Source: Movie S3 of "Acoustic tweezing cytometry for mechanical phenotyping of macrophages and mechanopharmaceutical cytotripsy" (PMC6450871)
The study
The authors attach gas-filled lipid microbubbles (MBs, about 2.6 µm across) to integrins on cultured mouse peritoneal macrophages through RGD peptide. Ultrasound (US) exerts a force on the bubble, which is used to probe the mechanics of the cell under different treatments.

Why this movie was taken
It is one of five matching movies (S1–S5: control, soluble clofazimine, polyethylene beads, fixed, clofazimine crystals). This one is the polyethylene group: macrophages incubated overnight with solid 1–3 µm beads. Single bright-field panel, no fluorescence. Blue arrow: MB. Green outline: polyethylene beads, by the paper's colour code for the matching figure; the cell border is not marked in the frames shown. One 50 ms US pulse (1.25 MHz, 0.025 MPa) starts at t = 0, from a transducer tilted 45° to the dish; its direction in the image is not stated. Recorded at 2000 frames/s; the printed clock runs from -0.05 to 1 s over 196 frames, and even spacing is not stated. A label gives the US state. Scale bar 10 µm.

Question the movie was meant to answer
Does the attached bubble change position before, during or after the pulse, and if so how far and how fast?

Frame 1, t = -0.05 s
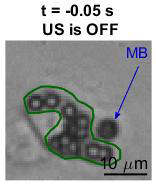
A peritoneal macrophage that spent the night with polyethylene beads is at rest, carrying a gas microbubble on its surface as a mechanical handle. Macrophages engulf particles this size by wrapping them in actin-driven membrane and holding them in phagosomes. The roughly ten refractile beads, packed in a curved band inside the outline, are therefore probably internalized, although one bright-field plane cannot exclude some sitting on top. The cell's border is barely visible; a faint line spanning the concave side of the bead cluster may be part of it.

The bubble is the dark disc beside the beads. Its RGD peptide binds integrins, which in adherent cells connect through adaptors such as talin to cortical actin. Ultrasound will push on the compressible gas, and the bubble's displacement will report how firmly the integrin-cytoskeleton linkage and the surrounding cortex resist. Solid cargo might alter that resistance by crowding the cytoplasm or by prompting actin remodelling; this group tests solid cargo without a drug, but cannot by itself separate those two effects.

At -0.05 s the ultrasound is off, so this position is the unforced reference. The bubble looks about 5 µm wide, larger than the stated average, perhaps partly because defocus broadens it. One frame cannot yet show whether it is stationary.

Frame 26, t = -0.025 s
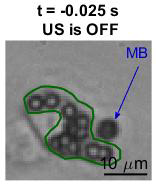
The macrophage and its bubble stay at rest: over these 25 ms without ultrasound, the bubble, the beads and the faint line beside them all hold their places, the bubble to within about 0.02 µm. This answers the earlier question of whether the bubble is stationary and sets a steady baseline for the pulse.

The stillness already says something about attachment. A free bubble of the stated size in water would wander roughly 0.1 µm along each axis by diffusion in this time, and this one wanders several times less, so the cell or a surface probably restrains it. If thermal motion stays under 0.02 µm, the hold is stiffer than about 10 pN/µm, a low bar that integrins bound to cortex would easily pass but that other contacts could also meet. It says nothing about how the cell yields to larger forces. Macrophage crawling, actin turnover and phagosome transport typically take seconds to minutes, so even an active cell would look frozen here. A prompt displacement much larger than this baseline, starting with the pulse, could be attributed to ultrasound rather than to cell motility or drift.

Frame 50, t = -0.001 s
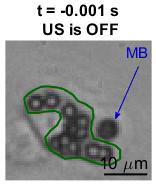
The macrophage and its bubble remain at rest up to the last millisecond before the pulse: the bubble keeps its place beside the beads to within about 0.02 µm, and the bead cluster does not move either. The unforced baseline now spans 49 ms, almost exactly the length of the coming pulse, so the cell serves as its own duration-matched control. Any motion above roughly 0.05 µm during the 50 ms of ultrasound would exceed what the cell and bubble do unprompted in the same time.

The bubble's apparent width also holds steady, so its gas is not visibly dissolving or expanding, and the starting handle is the same as at the outset. How far integrins and cortex give way under a strong push is still untested. The beads offer a second reference: if they stay put while the bubble moves, the whole cell or dish has not simply shifted.

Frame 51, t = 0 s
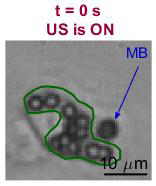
The ultrasound pulse has just begun, and the macrophage's bubble is only starting to respond: it lies about 0.03 µm nearer the bead band than before, barely outside its resting scatter, with no clear change in width, while the beads stay put. This frame is best read as the starting point of the loading.

At the stated frame rate each image spans at most 0.5 ms, and how exactly the label matches the arrival of sound is unknown, so the force may have acted only briefly. Once it acts fully, the gas should swell and shrink every 0.8 µs, far too fast to resolve here, while the time-averaged radiation force pushes the bubble along the beam. Fluid drag and the viscoelastic cortex behind the integrins would then set how quickly it moves. So small a shift now is therefore no evidence of a stiff cell.

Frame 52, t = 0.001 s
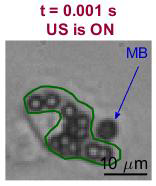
The macrophage's bubble yields to the ultrasound within 1 ms: it now lies about 0.14 µm from rest, over ten times its resting scatter, while the beads hold their places, which argues against a shift of the whole cell or dish. The bubble moves obliquely into the crook of the bead band, toward the band's middle and toward the arm of beads nearest it.

The speed is roughly 0.1 mm/s, far too fast for crawling or actin-driven transport, so the movement is passive. It is also slow for the force expected. In stem cells, similar ultrasound was estimated to push integrin-bound bubbles of about 4 µm with 17-25 nN (PMC6113316). Even 1 nN would drive a free bubble through water hundreds of times faster than this, so the cell probably restrains it strongly from the start, although the force here is not given. The cortex could be deforming beneath bound integrins, or the bubble could be pivoting or rolling on its contact; the frames cannot separate these. Because the beam is tilted, motion out of the image plane would also be missed.

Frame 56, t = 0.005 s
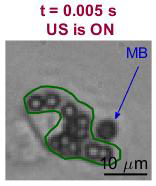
The macrophage's bubble keeps yielding but is slowing sharply: between 1 and 5 ms of ultrasound it moves about another 0.12 µm, reaching 0.26 µm from rest, still obliquely into the crook of the bead band. Its pace falls from about 0.1 mm/s in the first millisecond to about 0.03 mm/s on average here, and to less than that by the end of the interval. The beads do not move measurably.

This deceleration under an unchanged label is what restraint looks like. A free bubble under steady radiation force should drift at a constant speed set by fluid drag, whereas one held by integrins and cortex slows as elastic and viscous resistance builds. A fast first step followed by slower creep is the usual response of integrin-bound cytoskeleton to a sudden load, and integrin-bound bubbles on stem cells also creep under 50 ms pulses (PMC10590420). The tilted beam could in part be pressing the bubble into the cell, out of view. Whether the creep continues, and how much recoils when the ultrasound stops, will help separate stored elastic strain from flow.

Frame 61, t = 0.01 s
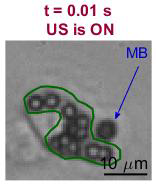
The macrophage's bubble continues to creep toward the bead band between 5 and 10 ms of ultrasound: it moves about 0.09 µm farther, to 0.35 µm from rest, at roughly 0.02 mm/s. The beads hold still, so the displacement is local to the bubble and its contact with the cell.

The push carries on while the rate keeps falling, so the load is being met by something whose resistance grows, as expected of cortical actin behind integrins. The direction is also changing. The component toward the nearest bead arm has almost stopped at about 0.12 µm, while the component toward the middle of the band continues. The bubble may be meeting firmer cell material on the arm's side, such as bead-packed cytoplasm, or it may be turning about its attachment. The disc looks about 3% narrower than at rest, which may mean that the tilted push has altered its focus slightly; it does not suggest lasting gas loss on its own.

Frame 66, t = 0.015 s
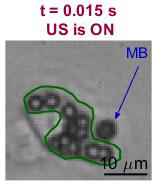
The macrophage's bubble creeps on between 10 and 15 ms of ultrasound, by about 0.065 µm to 0.41 µm from rest, at roughly 0.013 mm/s. It now moves straight toward the middle of the bead band, with no further approach to the nearest bead arm. The beads hold still and the bubble stays attached.

The pace is about a tenth of that in the first millisecond, so the linkage neither stops like a simple spring nor flows like a fluid at constant speed. Viscoelastic cortex responds this way: some filaments and crosslinks strain at once, while others unbind, slide and rearrange, so the deformation spreads over many timescales. A bubble rolling or pivoting slowly over the surface could give a similar curve. The shift is already far beyond anything this cell and bubble did unprompted. Recoil when the ultrasound stops would show how much of it is stored elastically.

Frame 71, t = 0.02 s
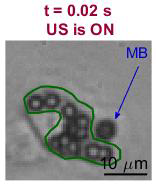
The macrophage's bubble keeps creeping between 15 and 20 ms of ultrasound, by about 0.09 µm to 0.48 µm from rest. The rate, near 0.02 mm/s, is no longer falling, and the path begins to bend: while nearing the middle of the bead band, the bubble draws slightly away from the bead arm it first approached. The beads stay in place to within a few hundredths of a micrometre.

A uniform viscoelastic pad pulled along one line should deform along that line. The bend therefore suggests that the contact is uneven, with stiffer cell material on one side, or that the bubble is rolling or pivoting about its integrin bonds as it is pushed. Steady creep at this stage means resistance is not yet catching up with the load. Active stiffening through integrin signalling and actin recruitment usually takes seconds, so both the give and the restraint here are probably passive.

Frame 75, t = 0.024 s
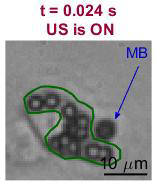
The macrophage's bubble moves on between 20 and 24 ms, almost halfway through the pulse, by about 0.075 µm to 0.54 µm from rest, still near 0.02 mm/s. It continues to bend away from the nearest bead arm as it nears the middle of the band. The attachment thus yields steadily rather than arresting.

The beads' near stillness needs careful reading. Solid polyethylene is far less compressible than gas, so this sound field should push the beads much less than the bubble. Strain could reach them only through the cell, and most stay put to within about 0.04 µm; the bubble's half-micrometre displacement is therefore mostly spent close to its contact, by local cortical deformation or by the bubble rolling or pivoting. The cell as a whole is not shifting. This does not measure how stiff the cytoplasm around the beads is.

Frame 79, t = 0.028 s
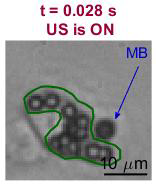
The macrophage's bubble quickens a little between 24 and 28 ms, just past the middle of the pulse. It travels about 0.11 µm, to 0.63 µm from rest, at nearly 0.03 mm/s, and its path swings most sharply here: it slips away from the nearest bead arm by about 0.07 µm while continuing toward the middle of the band.

Brief quickening with a change of direction could mean that some bonds or filaments let go and the load shifted to others, or that the bubble rolled past a firmer part of the cell. It is not a jump, since the motion is spread over several milliseconds and the bubble remains attached. The beads in the nearest arm also appear to lie up to about 0.07 µm farther from the bubble than at rest. If real, some strain does reach the cell interior next to the contact, but the shift is small and the adjacent bubble's blurred edge may contribute.

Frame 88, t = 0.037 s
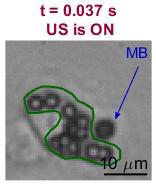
The macrophage's bubble slows again between 28 and 37 ms, about three quarters of the way through the pulse. It creeps roughly 0.1 µm, to 0.71 µm from rest, at about 0.011 mm/s, less than half the pace of the preceding few milliseconds. It still moves toward the middle of the bead band and away from the nearest arm. Most beads hold still.

The attachment is neither tearing nor freely flowing, because failure would speed the bubble up rather than slow it. Over the pulse so far, displacement has grown roughly as the square root of time. In other cells, power-law creep exponents usually lie between 0.1 for more elastic and 0.5 for more fluid behaviour (PMC8523554), so this linkage would sit at the compliant, fluid-like end, unless rolling or slipping of the bubble adds to true deformation. A single bubble cannot distinguish these.

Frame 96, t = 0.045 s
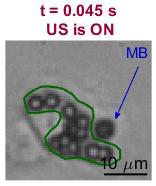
The macrophage's bubble creeps on between 37 and 45 ms, by about 0.08 µm to 0.79 µm from rest, at roughly 0.01 mm/s. It is now carried almost straight toward the middle of the bead band, and the sideways bend has nearly ended. The attachment holds.

A viscoelastic link under a sustained load would slow in this way, as more of the force is taken up by stretched integrins and cortex. The displacement is still under a third of the stated bubble diameter, so a contact patch of ordinary size could remain bound throughout. Most beads stay within about 0.04 µm of their places, so the deformation is concentrated near the bubble or the bubble is pivoting over it.

How much the engulfed beads stiffen or soften this response cannot be read from this movie alone; that needs bead-free macrophages under the same pulse.

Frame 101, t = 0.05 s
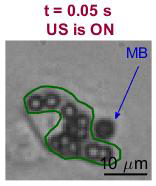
The macrophage's bubble reaches its farthest point as the pulse ends: it is about 0.8 µm from rest, a peak reached near 48-49 ms, and in these last 5 ms it hardly advances. The resistance of the attachment has nearly balanced the load, or the force is already fading at the pulse's edge. There is no detachment.

Over the whole pulse, the bubble went quickly at first, about 0.26 µm in 5 ms, and then crept the remaining 0.5 µm or so along a bent path toward the bead band. The beads in the nearest arm appear displaced by just under 0.1 µm, away from the bubble, and the others by less than 0.04 µm, so little of the strain reaches the interior.

Bubble size bears on the force. An uncoated 5 µm bubble would resonate near 1.3 MHz, close to the drive, and feel a much larger force than one of 2.6 µm, although a lipid shell shifts the resonance upward. The displacement therefore cannot be turned into a stiffness without knowing the true size. The label still reads ON, so unloading has yet to be tested.

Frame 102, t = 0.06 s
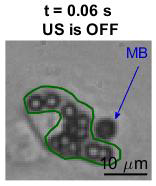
The macrophage's bubble springs back now that the ultrasound is off: it has moved about 0.33 µm away from the bead band since the 50 ms frame, recovering some 40% of its peak displacement and lying 0.48 µm from rest. The beads hold still, apart from the nearest arm, which also appears to relax, so the whole cell or dish has not shifted.

A bubble pushed freely through fluid would stop when the force ended, not return. Something therefore stored elastic energy during the pulse: probably the integrin-linked cortex, though the membrane or the cell body against which the bubble was pressed could contribute. The remaining displacement shows that much of the creep was not instantly reversible.

The return is straight, directly away from the middle of the band, and does not retrace the bent inward path. The bubble thus comes back along a different side of the contact, as an uneven or pivoting attachment would allow. The average speed is 0.03 mm/s, and with no image between 50 and 60 ms this is only a minimum for the first recoil.

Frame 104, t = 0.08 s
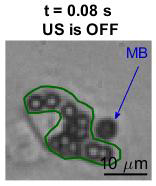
The macrophage's bubble goes on recoiling, but more slowly: between 60 and 80 ms it moves about another 0.14 µm away from the bead band, to 0.34 µm from rest, at an average of 0.007 mm/s against at least 0.03 mm/s in the first 10 ms without ultrasound. The beads stay put.

A fast elastic part followed by slower relaxation is the counterpart of the fast step and slow creep during the pulse, and is expected if viscous elements in the integrin-linked cortex hold back the springs. Nearly 60% of the peak displacement has now been recovered. Passive recoil should slow as it nears rest and should not pass it, and the bubble is still well short of its starting point. Diffusion of a loosely held bubble would not produce so directed a return. The bubble's apparent width is back to about its resting value, so nothing suggests that gas was lost during the pulse.

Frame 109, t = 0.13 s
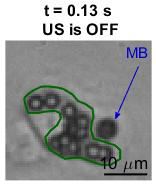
The macrophage's bubble is still recoiling, now slowly: from 80 to 130 ms it moves about 0.1 µm farther from the bead band, at 0.002 mm/s, and lies 0.25 µm from its pre-pulse position. The beads hold still. The speed has fallen more than tenfold since the first 10 ms after unloading, so most of the return came early, as a relaxing viscoelastic attachment, probably integrins and cortex, would give.

About 70% of the peak displacement has been recovered. What remains is many times the resting scatter, so the bubble has not yet come home. It may still be relaxing, or part of the displacement may be a lasting change, for example from crosslinks that rearranged or integrin bonds that slipped. In stem cells, integrin-bound bubbles often retract only partly after a pulse (PMC6113316). The remaining offset also points partly sideways, away from the nearest bead arm, so the contact itself may have turned.

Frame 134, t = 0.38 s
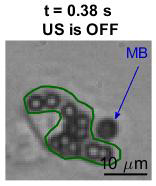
The macrophage's attachment finishes its slow recoil: between 130 and 380 ms the bubble moves a further 0.08 µm away from the bead band, most of it by about 280 ms, and then settles about 0.2 µm from its pre-pulse position. The beads do not move. The mean speed is only 0.0003 mm/s, so this tail is visible only because the interval is long.

The settled bubble is clearly held. A free bubble of the stated size would diffuse sideways by typically 0.3 µm per axis in this time and rise about 0.9 µm, or over 3 µm if it is really 5 µm wide. Instead its motion is smooth, in one direction and decelerating, with steady width and sharpness, as expected of a relaxing viscoelastic link, probably through integrins.

About a quarter of the peak displacement remains. Either the cortex relaxes still more slowly, or bonds and filaments have been rearranged so that the bubble rests in a new place. Buoyancy loads the attachment by only about 0.1 pN if the stated size holds, so it cannot by itself account for a strong pull away from rest.

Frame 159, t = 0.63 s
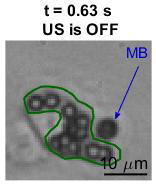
The macrophage now keeps its bubble at rest: between 380 and 630 ms the bubble moves by no more than about 0.01 µm, with unchanged width and sharpness, and the beads hold still. The recoil has effectively ended about 0.2 µm short of the starting position. A free bubble of the stated size would typically have diffused about 0.3 µm per axis and risen nearly 1 µm in these 250 ms, so continued restraint is well supported, though not integrins specifically.

The offset looks more like a lasting change than slow recovery. A linear power-law cortex that crept as this one did, roughly as the square root of time, should have recovered about another 0.03 µm here, and none is seen. Slipped or reformed integrin bonds, rearranged crosslinks or a bubble turned on its contact could each leave such a set. Active pulling would be hard to see: in other cells, actin flow moves integrin-bound particles at tens of nanometres per second, or around 0.01 µm here.

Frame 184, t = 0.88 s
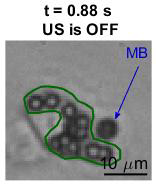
The macrophage still keeps its bubble at rest between 630 and 880 ms: the bubble stays within about 0.02 µm of its settled position, roughly 0.2 µm from where it began, its width and sharpness hold, and the beads do not move. Stillness since 380 ms now spans half a second.

This constrains the attachment. Thermal motion would shake a bubble by more than 0.02 µm unless its effective sideways stiffness exceeded roughly 10 pN/µm, so a slack tether is unlikely. The bubble wanders no more now than before the pulse, so the pulse has not visibly loosened the hold, although both records reach only the limit of what can be measured. The bound is probably below what a well-anchored integrin-cortex link provides. A link that is as tight as before but displaced fits bonds or filaments that rearranged and reset, or a bubble resettled in a new, firm contact, better than one left dangling.

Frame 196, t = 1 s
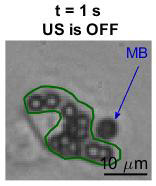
The macrophage still holds its bubble at rest as the record ends: from 0.88 to 1 s the bubble stays within about 0.02 µm of its settled position, its width is unchanged and the beads hold still. The plateau has lasted since about 0.3 s.

Overall, the bubble was still before the pulse, moved about 0.8 µm toward the bead band during it, about a third of that within 5 ms and the rest as creep, and then returned about 0.6 µm, more than half of that by 60 ms and nearly all by 0.3 s. Some 0.2 µm, a quarter of the peak, is not recovered by 1 s. The printed clock steps 1 ms through the pulse but 10 ms afterward, so the fastest part of the return was not sampled and 0.03 mm/s is only a minimum speed.

Viscoelastic creep and recoil of the integrin-cortex attachment is the most plausible explanation, with a lasting set from rearranged bonds or filaments, or from rolling of the bubble to a new contact. Whether the solid beads influenced this requires comparison with many control macrophages.

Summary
A macrophage that probably engulfed its beads carries a bubble bound through RGD to integrins, which usually connect to cortical actin. Ultrasound loads this attachment, and the bubble's motion reports how it deforms. Before the pulse the bubble is still to within about 0.02 µm, too still to be free in the fluid.

During the pulse it yields at once, about 0.14 µm in 1 ms and 0.26 µm in 5 ms, and then creeps to about 0.8 µm at 48-49 ms, roughly as the square root of time. Most beads stay within about 0.04 µm. After unloading it recoils, lying 0.48 µm from rest at 0.06 s, 0.34 µm at 0.08 s and 0.25 µm at 0.13 s, and settles near 0.2 µm from about 0.3 s to the end. Fast give, slow creep, fast recoil, slow relaxation and a residue fit a viscoelastic integrin-cortex link with some lasting rearrangement. Similar bubbles on stem cells also creep and recover only partly (PMC10590420). Rolling or pivoting of the bubble may contribute.

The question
Yes. The bubble was still before the pulse, moved about 0.8 µm toward the bead band during it and returned about 0.6 µm afterward, leaving about 0.2 µm unrecovered at 1 s. The inward speed was about 0.1 mm/s in the first millisecond, 0.03 mm/s from 1 to 5 ms, then about 0.01-0.03 mm/s until it nearly stopped in the last few milliseconds. The return averaged at least 0.03 mm/s over the first 10 ms, 0.007 mm/s to 0.08 s and 0.002 mm/s to 0.13 s. Positions scatter by about 0.01 µm, with perhaps 0.05 µm of systematic error; out-of-plane motion is unseen. In the matching single examples, the control bubble moved about 1.1 µm and the fixed cell's about 0.5 µm. The bead-laden cell falls between, but one cell each, with unknown differences in bubble size and contact, cannot show an effect of the beads.

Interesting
First, recovery stops short. The offset is steady from about 0.3 to 1 s, whereas a linear power-law cortex should have kept recovering by several hundredths of a micrometre. The cortex may have yielded, bonds may have slipped, or the bubble may have rolled to a new contact. I am fairly confident of the offset and less so of its cause. Repeated pulses, longer tracking and actin inhibition would help separate these.

Second, the bubble does not retrace its path. It first moves into the crook of the bead band, toward the nearest arm of beads, then bends away from that arm, and returns in a straight line on the other side. Uneven stiffness around the contact, perhaps from the beads, or pivoting about the bonds could cause this. I am fairly confident of the loop, which spans about 0.2 µm. Bubbles placed at different positions, with side-view imaging, would test it.

Third, the beads nearest the bubble seem to shift by just under 0.1 µm during the pulse and mostly return, while others barely move. Strain may reach the cell interior only next to the contact, although the bubble's blurred edge could mimic so small a shift. Confidence is moderate to low. Fluorescent beads tracked at higher magnification, with membrane and actin markers, would settle it and show whether all the beads are internal.

